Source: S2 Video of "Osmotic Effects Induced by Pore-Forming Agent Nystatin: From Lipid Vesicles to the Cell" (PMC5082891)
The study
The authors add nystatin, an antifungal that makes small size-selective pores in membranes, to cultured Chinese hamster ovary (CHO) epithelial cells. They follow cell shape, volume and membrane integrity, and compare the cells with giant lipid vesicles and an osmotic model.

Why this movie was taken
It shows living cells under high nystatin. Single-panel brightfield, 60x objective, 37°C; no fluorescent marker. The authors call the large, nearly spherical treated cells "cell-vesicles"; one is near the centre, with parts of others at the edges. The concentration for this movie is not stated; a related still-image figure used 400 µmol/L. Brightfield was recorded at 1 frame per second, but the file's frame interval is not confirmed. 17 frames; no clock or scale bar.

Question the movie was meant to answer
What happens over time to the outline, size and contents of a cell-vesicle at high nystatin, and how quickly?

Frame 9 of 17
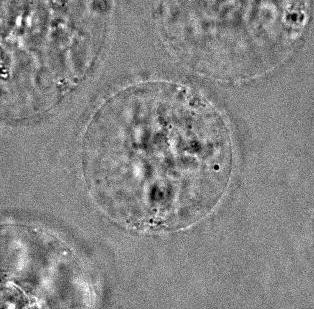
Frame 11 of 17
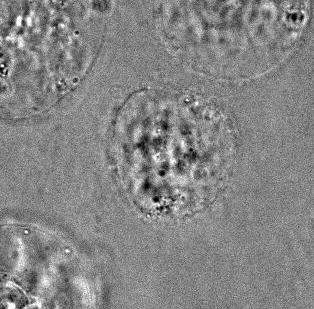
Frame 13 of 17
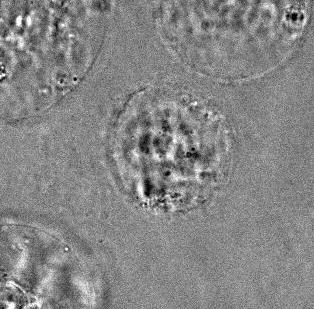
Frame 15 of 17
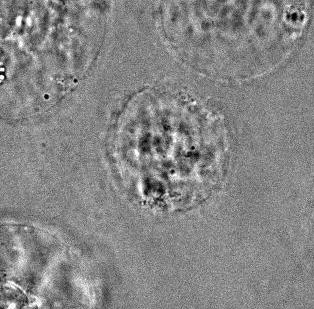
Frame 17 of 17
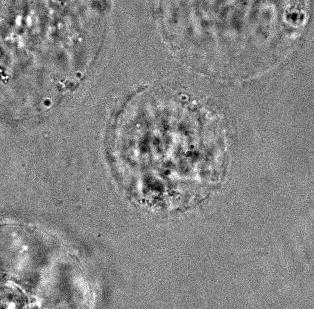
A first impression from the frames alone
About a quarter of the apparent membrane area disappears, far beyond elastic recoil, with no reswelling cycle. Seen: diameter is steady through frame 10, falls by about 10-12% in one interval, and ends about 15% smaller with no reswelling. If near-spherical, that is roughly 28% less apparent surface. Established knowledge: bilayers tear after only a few percent of area stretch, and lipid vesicles with osmotic pores usually show small drops followed by resealing and reswelling. Inference: the cell-vesicle does not behave like one simple lipid vesicle cycle. Most of the lost area must be folded, collapsed into wrinkles, shed, or pulled in by a contractile or elastic internal network. An internal network under tension could supply the force to keep expelling cytosol after membrane tension is gone, which would explain the slow tail.

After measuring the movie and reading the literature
Burst cell shrinks, but so do lipid vesicles
When a nystatin-swollen cell bursts, its outline shrinks by about a sixth and stays small, but one bare lipid vesicle pictured in the same paper shrinks by about the same fraction, so the size loss alone does not call for an internal pulling skeleton.

What could not be tested comes first: nothing in this brightfield material shows membrane, actin or height during rupture, so where the membrane goes and what drives the shrinkage stay open.

What is seen is firm. The nystatin-swollen CHO cell has a steady outline (76.9 px) until it bursts between frames 10 and 11. Its radius falls 11-15% in that interval and ends 15-19% smaller by the texture boundary, with no reswelling. As a sphere that is about 28-34% of apparent area. The dark-ring fit is looser (10-18%, seed-dependent). Unruptured neighbours keep their radius in both movies (2 of 2), and drift is below 0.6 px.

The sister movie repeats it. The S1 central cell goes from 67.4 to 56.3 px (-16.5%) and the lower-right cell from 65.5 to 53.6 px (-18%). So 3 of 3 measured ruptures shrink by this much and stay small.

The first reader inferred that this exceeds what a lipid vesicle does and that a tense internal network is needed. That is not supported. Fig 10c shows one cytoskeleton-free lipid vesicle under nystatin shrinking 16-17% in diameter within 3 s (ruler reading), and the supplement says resealed vesicles are considerably reduced. The benchmark assumed was reversible swell-burst cycling; these are irreversible ruptures. The authors report actin collapsed and absent from the upper cell-vesicle, and absent from the borders of large blebs.

Some results cut the other way. A small slow tail occurs in 2 of 3 ruptures, though leakage through a closing pore would give it too. In the third, the radius recovers slightly, 54.7 to 56.6 px, with frame 11 partly obscured. Altered actin remains at the attached base. Only one slow lipid-vesicle rupture is available, and the fast one in Fig 10d shrinks much further, so a common fixed fraction is not established. A minor network contribution therefore remains possible.

The best account is ordinary irreversible osmotic rupture, with surplus membrane folded, rolled up, fragmented or shed. Lipid-only bursting into tubes and buds is known for charged vesicles; that it occurs here is inference. The paper reports the event qualitatively; this file is S2, the fast rupture, since S1 matches the upper row of Fig 2. Two modest remarks are left: the outline persists here despite 'total fragmentation', and the published model falls only about 5% in volume against roughly 40% implied by the outlines. A membrane label imaged in 3D would settle it.

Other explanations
1. Internal elastic or contractile network (first reader). For: a small tail in 2 of 3 ruptures (main cell; S1 lower-right); residual actin at the base; contents move with the edge. Against: 1 lipid vesicle shrinks as much, and the S1 central cell does not go on shrinking but recovers slightly (54.7 px in frame 11, 56.6 in frame 12, then flat; frame 11 rim partly obscured). Main cause about 7%; minor contributor about 20%. A tail is equally expected from leakage through a closing pore.
2. Flattening or height change with little volume loss. For: edge contrast reverses, asymmetric collapse, no z data. Against: the S1 remnant stays round and the vacated area nears background. About 10%.
3. Total membrane fragmentation (authors' words for S2). For: ragged, broken rim. Against 'total': a coherent dark outline persists to frame 17. Partial fragmentation fits the best explanation.
4. Artefact. Excluded by drift <0.6 px and constant neighbours.

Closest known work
Nearest: PMC5082891 (source, opened), same event in cells and GUVs, described qualitatively. Left as new: only the numbers (15-19% radius, 3 ruptures) and their mismatch with the model.
PMC7750460 (opened): same group, CHO cells in hypotonic media or water; slow ruptures leave a smaller cell-vesicle in most cases; cytoskeleton left out of the model. Differs: no nystatin; no area budget in the passages read.
PMC8188222 (opened): charged GUVs burst or partly burst into tubes and buds at the pore rim, a lipid-only route for lost area; different trigger.
PMC4197780 (opened): reversible swell-burst cycles, resealing within 1 s, the benchmark the first reader assumed.
PMC11481189 (abstract opening only): oxidised GUVs show transient pores or explosion.

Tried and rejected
Unconstrained ring fits locked onto internal texture. Late dark-ring fits and several S1 lower-right seeds were visibly wrong, and the S2 neighbour's dark-arc fit changed fringe. A radial texture profile on S1 shows the pre-rupture peak at about 68 px and post at about 56 px, agreeing with the ring fit. Movement of contents judged by eye only. Movies are cropped separately, so only ratios are compared. Searches found no closer quantitative match.

